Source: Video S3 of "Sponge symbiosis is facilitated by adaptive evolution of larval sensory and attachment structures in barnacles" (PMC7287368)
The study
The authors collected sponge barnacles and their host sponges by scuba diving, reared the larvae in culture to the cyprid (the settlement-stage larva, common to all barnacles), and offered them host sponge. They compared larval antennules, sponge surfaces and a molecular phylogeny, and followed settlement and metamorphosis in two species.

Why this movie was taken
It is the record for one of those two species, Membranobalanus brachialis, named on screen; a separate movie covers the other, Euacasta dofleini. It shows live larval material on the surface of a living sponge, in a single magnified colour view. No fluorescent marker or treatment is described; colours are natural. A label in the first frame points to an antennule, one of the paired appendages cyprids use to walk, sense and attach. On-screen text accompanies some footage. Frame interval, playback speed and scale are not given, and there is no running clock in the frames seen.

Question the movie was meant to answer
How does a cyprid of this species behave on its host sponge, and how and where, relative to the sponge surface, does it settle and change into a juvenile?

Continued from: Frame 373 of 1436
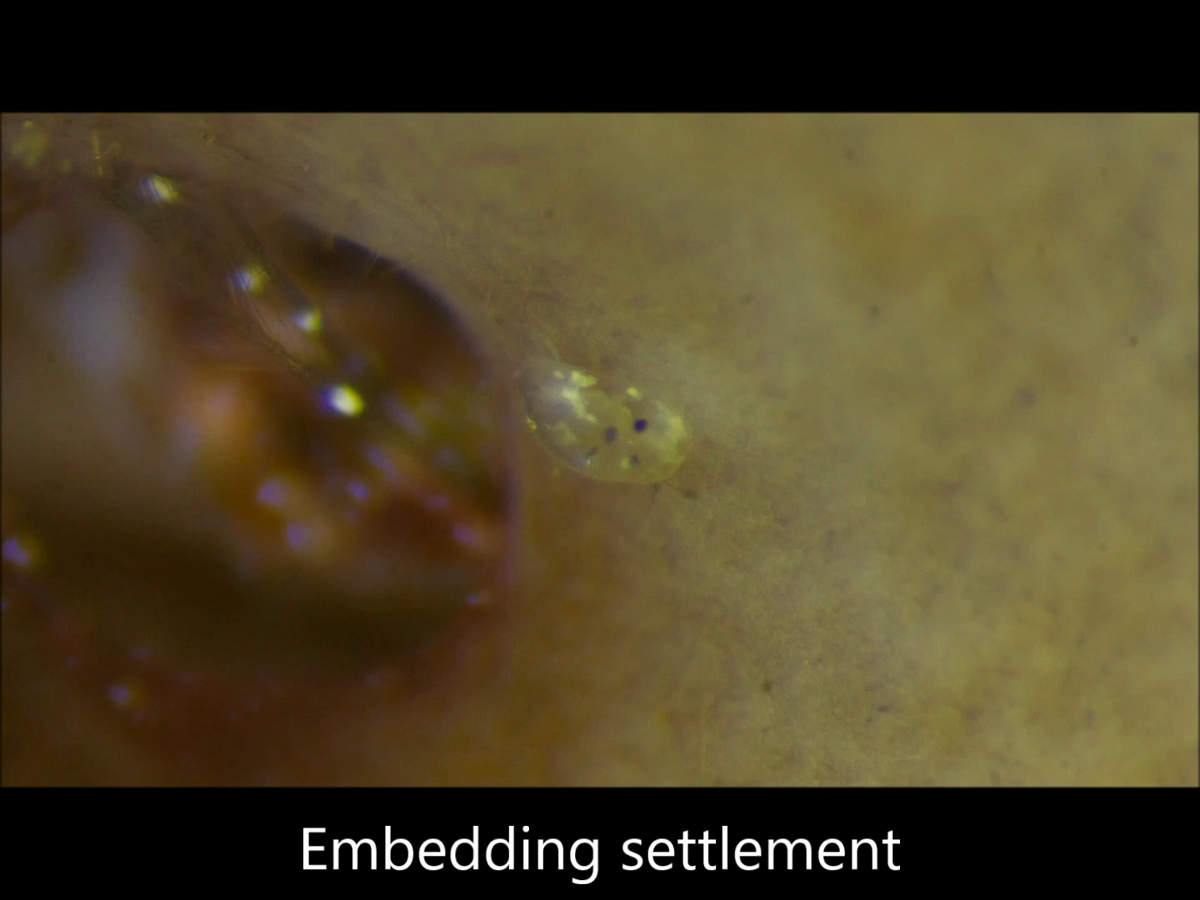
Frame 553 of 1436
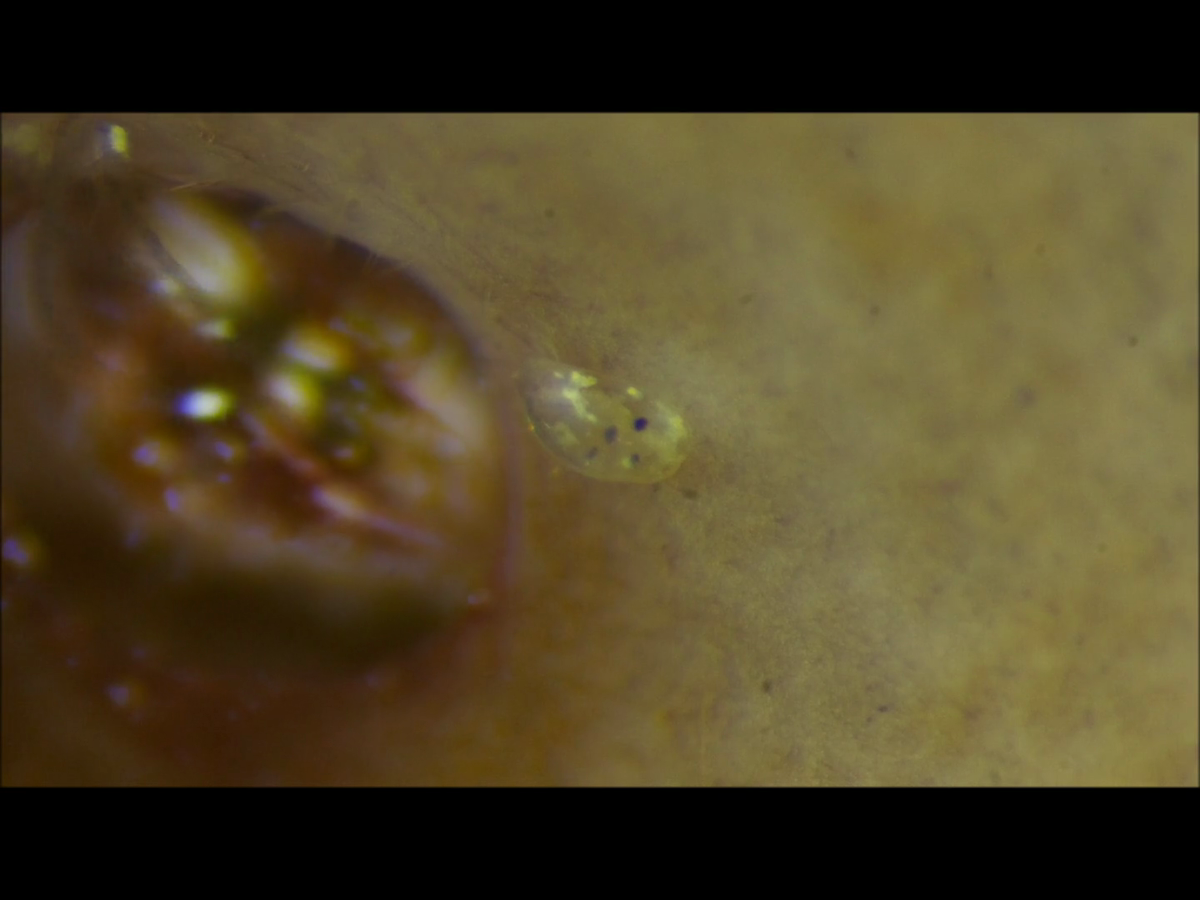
The cyprid holds still beside the opening and has not visibly sunk in, while something inside the opening moves. The bundle of fine threads rests across the cavity at first, then slides steadily toward the far rim, and the pale and reddish folds beneath become brighter and clearer. The larva and surrounding skin keep their sharpness and place, so neither refocusing nor a moving stage explains this. The fine, roughly parallel threads look less like sponge tissue than like the bristles of a limb, perhaps one of the feeding limbs (cirri) of an adult barnacle lodged in the hole. Loose fibres carried by water movement could look similar.

The cyprid's eyes, pigment spots and carapace outline shift by less than one hundredth of its body length, in contrast to its earlier rocking. Part of this stretch is a held picture, but the stillness persists through the moving footage. It fits a larva firmly held by its antennules, perhaps now cemented, though neither the antennules nor cement can be seen. The near rim barely moves and no tissue has visibly covered the carapace, so embedding remains undemonstrated.

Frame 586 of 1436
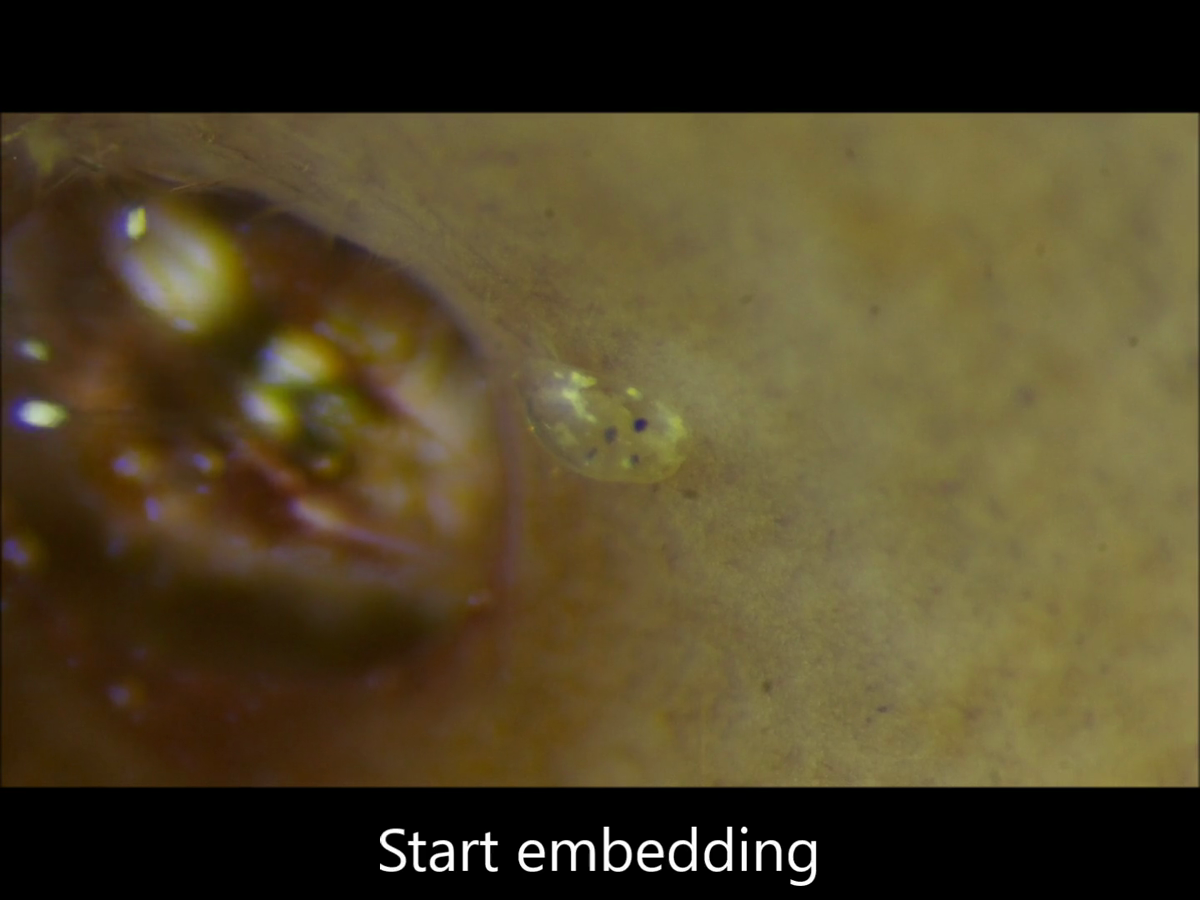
The cyprid stays fixed in place while movement continues inside the opening. The last of the bundle of fine threads leaves the cavity near the larva, and bright glints shift toward the far side, while the pale tissue and folds deeper down hardly move. This fits a wet, bristled limb being drawn aside over a still interior, though a loose strand or film moved by water remains possible. Glints exaggerate slight tilting, so they do not measure contraction.

The near rim keeps its shape and does not advance toward the larva, so the sponge is not visibly engulfing it. The larva's eye and pigment spots, and the full carapace outline, remain unchanged. The authors' caption now changes to "Start embedding", yet no sinking shows: any early entry is probably hidden beneath the front end, where the antennules would meet the sponge skin. Stillness fits a firm hold, but cement remains unproven.

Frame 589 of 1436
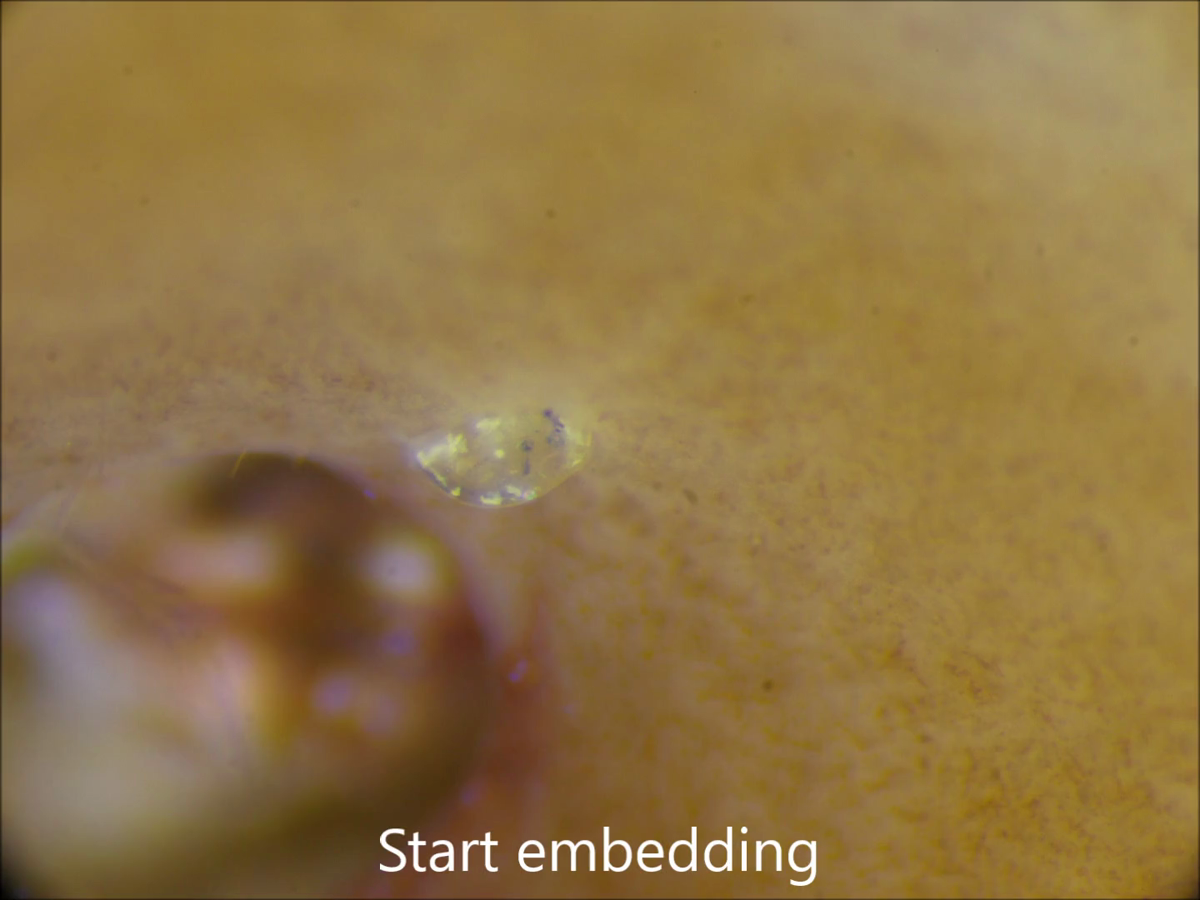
The cyprid may now be partly sunk into the sponge skin beside the opening, the first visible hint of embedding. A cut to a differently framed and rotated view hides an unknown interval. The larva's margin facing the opening is still crisp, but the opposite margin fades into a pale zone, and faint skin folds run out from both ends of the carapace. This fits a body pressed in at a slant, the skin dimpling or rising along one side, though changed focus and glare could blur that edge too. The pigment spots have changed arrangement, so the larva has probably rolled. The carapace looks intact, and the antennules, the likely anchor, stay hidden.

The opening lies in a different direction from the larva and has a different outline. The new viewing angle can account for both, so no contraction of the host needs to be inferred.

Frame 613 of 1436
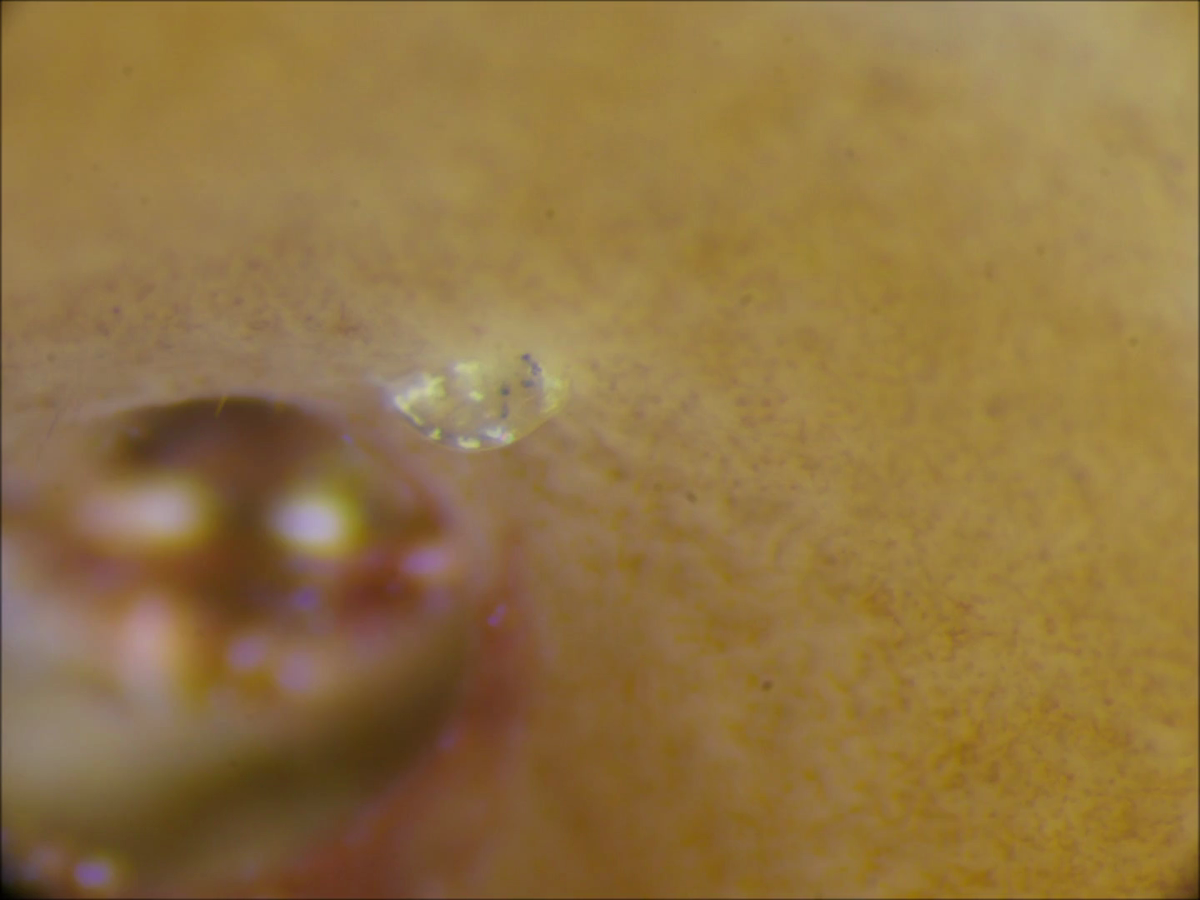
The cyprid is holding its place in the sponge skin while the inside of the opening beside it changes appearance. The record has become a run of still views separated by unknown intervals, so these are before-and-after comparisons rather than observed movements. The larva, the rim and the surrounding skin shift together between views with no change of spacing, so the animal is carried with its host or the stage rather than walking.

Inside the opening, a darker, rounded interior gives way in one view to brightly lit folds that converge near the larva, and the darker look has largely returned in the last. Something in the cavity therefore changed back and forth. Shifting of an animal lodged in the hole, a moving water film or refocusing could each do this, and contraction of the sponge is not shown.

The carapace margin away from the opening still fades into a pale zone, and skin folds still run from its narrow end. That modestly supports partial embedding over passing glare, but the larva sinks no deeper, and its antennules remain hidden.

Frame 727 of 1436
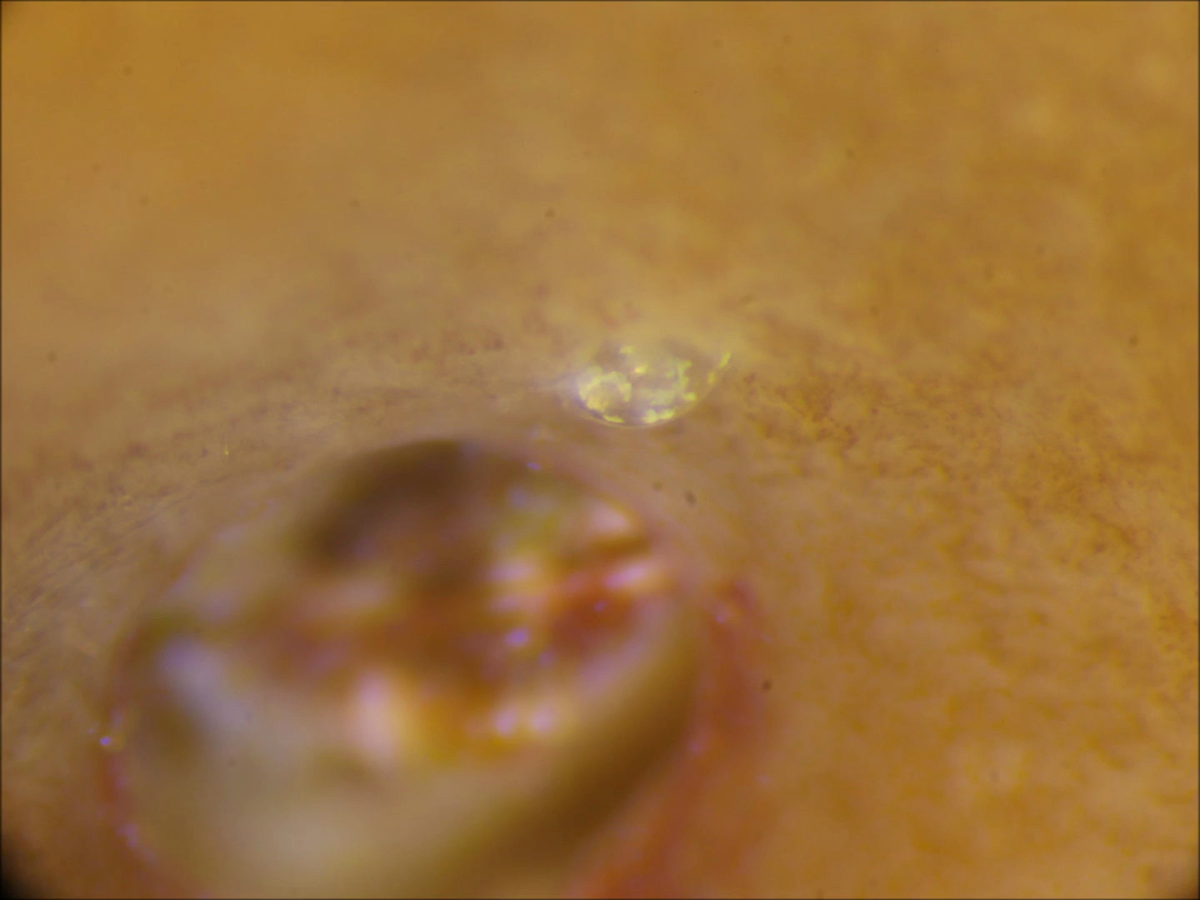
The opening beside the cyprid is probably the aperture of another barnacle: in two of the views a slender, jointed limb lies across it, carrying rows of long fine setae. That is how a barnacle's feeding limb (cirrus) looks, and adult sponge barnacles extend such limbs through holes of this kind. Another small crustacean cannot be excluded. The limb is gone in the next views. Its owner probably also explains the switching between bright folds and a darker interior, though lighting and focus change as well. The cyprid has therefore probably settled next to an adult; in other barnacles, adult proteins such as SIPC act as settlement pheromones (PMC4951644).

The cyprid first holds its site and form. Then, across an unseen interval, its exposed body becomes shorter and rounder. The dark eye spots are no longer distinct, and the eyed end fades into the skin with only a thin bright streak showing. Sponge tissue probably covers much of that end, consistent with entry beginning near the antennules, though a roll or changed lighting could also hide the eyes. In other barnacles the compound eyes are cast off during metamorphosis (PMC3364257), but no shell plates or shed carapace show that change here. Bright granules inside are probably reserve droplets or pigment.

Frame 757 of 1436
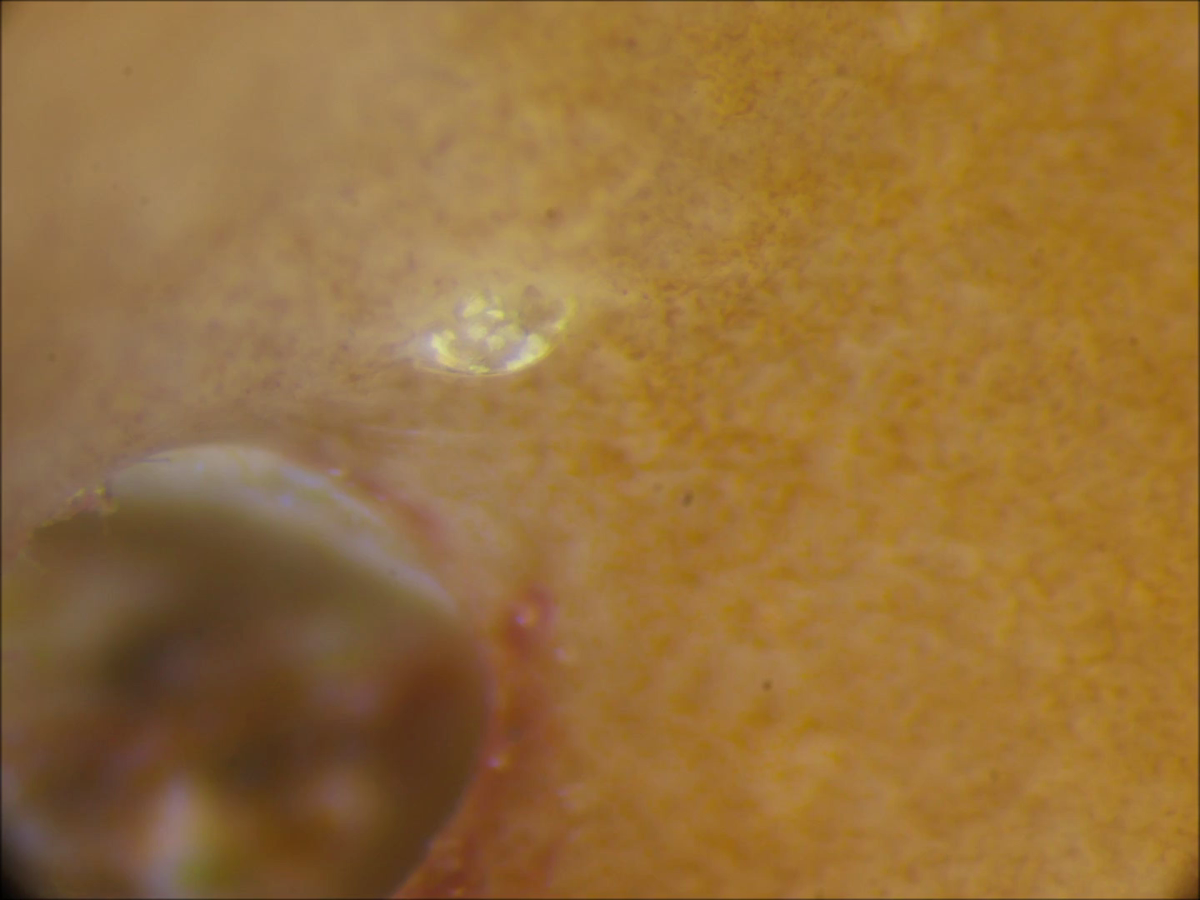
The cyprid remains lodged in the sponge skin without visibly sinking further. One view is held unchanged, then a jump hides an unknown interval. The exposed part of the larva is about the same size, its margin away from the opening still merges with pale skin, and no distinct eye spots have returned. That persistence in a new view favours partial embedding over passing glare.

The skin between the larva and the occupied opening looks broader: the distance to a pigmented spot on the rim rises by roughly a sixth, to a little under two body lengths. Faint lines cross this strip, so the skin may have been stretched, but a changed viewing angle could do the same. The larva therefore need not have walked. A pale curved band now lines the rim, and the interior behind it is blurred; whether this is a surface film or part of the animal inside is unclear.

Bright material inside the larva has regrouped into central patches and a marginal band. Tissue reorganisation before metamorphosis is possible, since in Balanus amphitrite the anterior oil cells disperse early in metamorphosis (PMC3364257), but altered lighting or a small roll is equally plausible. No shell plates are visible.

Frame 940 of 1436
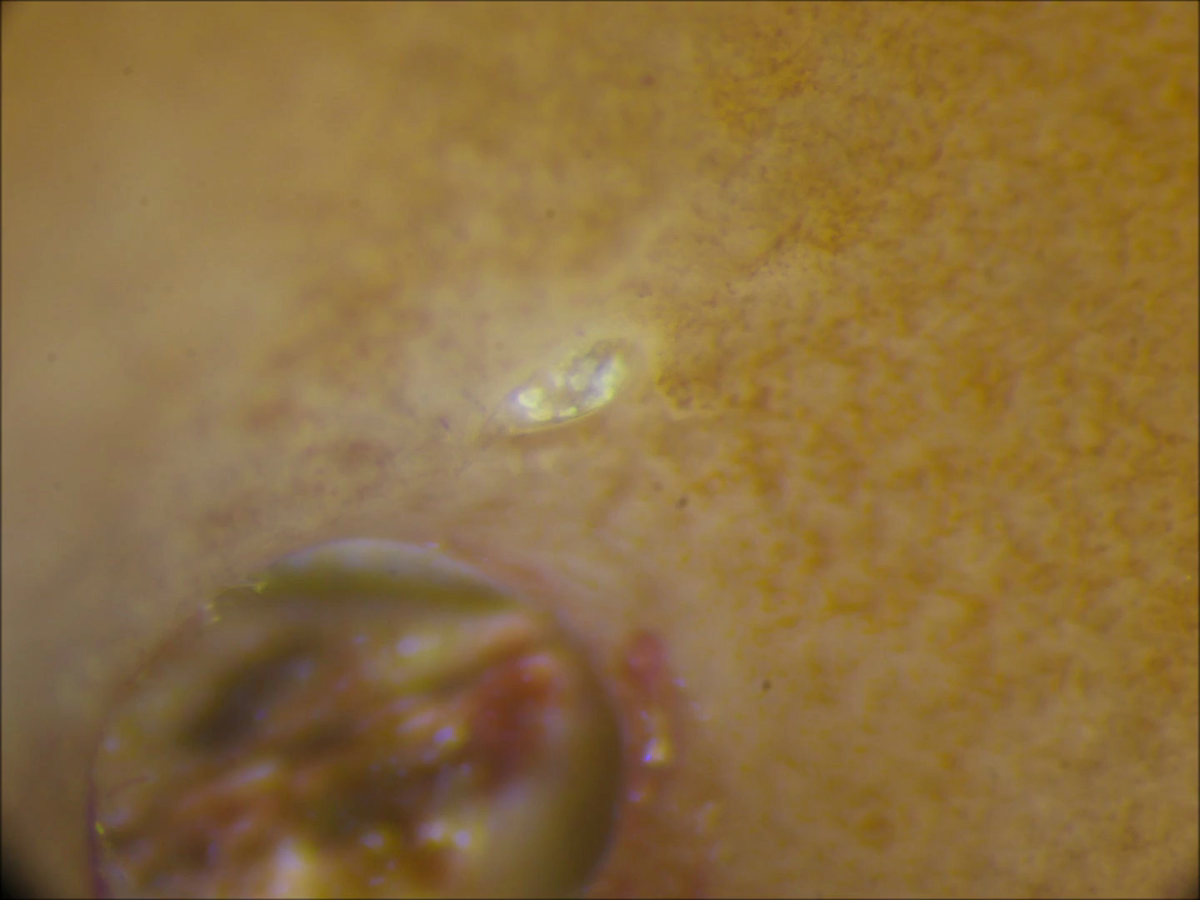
The cyprid is probably sinking deeper into the sponge skin, since less of its body is exposed while its distance from the occupied opening does not shrink. Across a run of still views it first keeps its form; then, between two of them, its bright exposed part becomes narrower and roughly a quarter shorter. It stays so through the later views. Pale tissue now surrounds most of it, with a thin carapace edge still visible toward the opening. A roll or a changed viewing angle at that step could account for part of this narrowing.

The larva, the rim and its pigmented spot turn together by several degrees, and the larva's spacing from the spot grows by less than a tenth. The larva is therefore carried with its host or the stage rather than walking, which supports firm anchorage. Whether cement or enclosing tissue provides it remains hidden.

Inside the opening, folded tissue is clear in most views and blurred in a few, through refocusing, a surface film or movement of the animal inside. The rim does not advance over the larva, so the cover probably comes from skin immediately around it. No shell plates or shed carapace indicate metamorphosis.

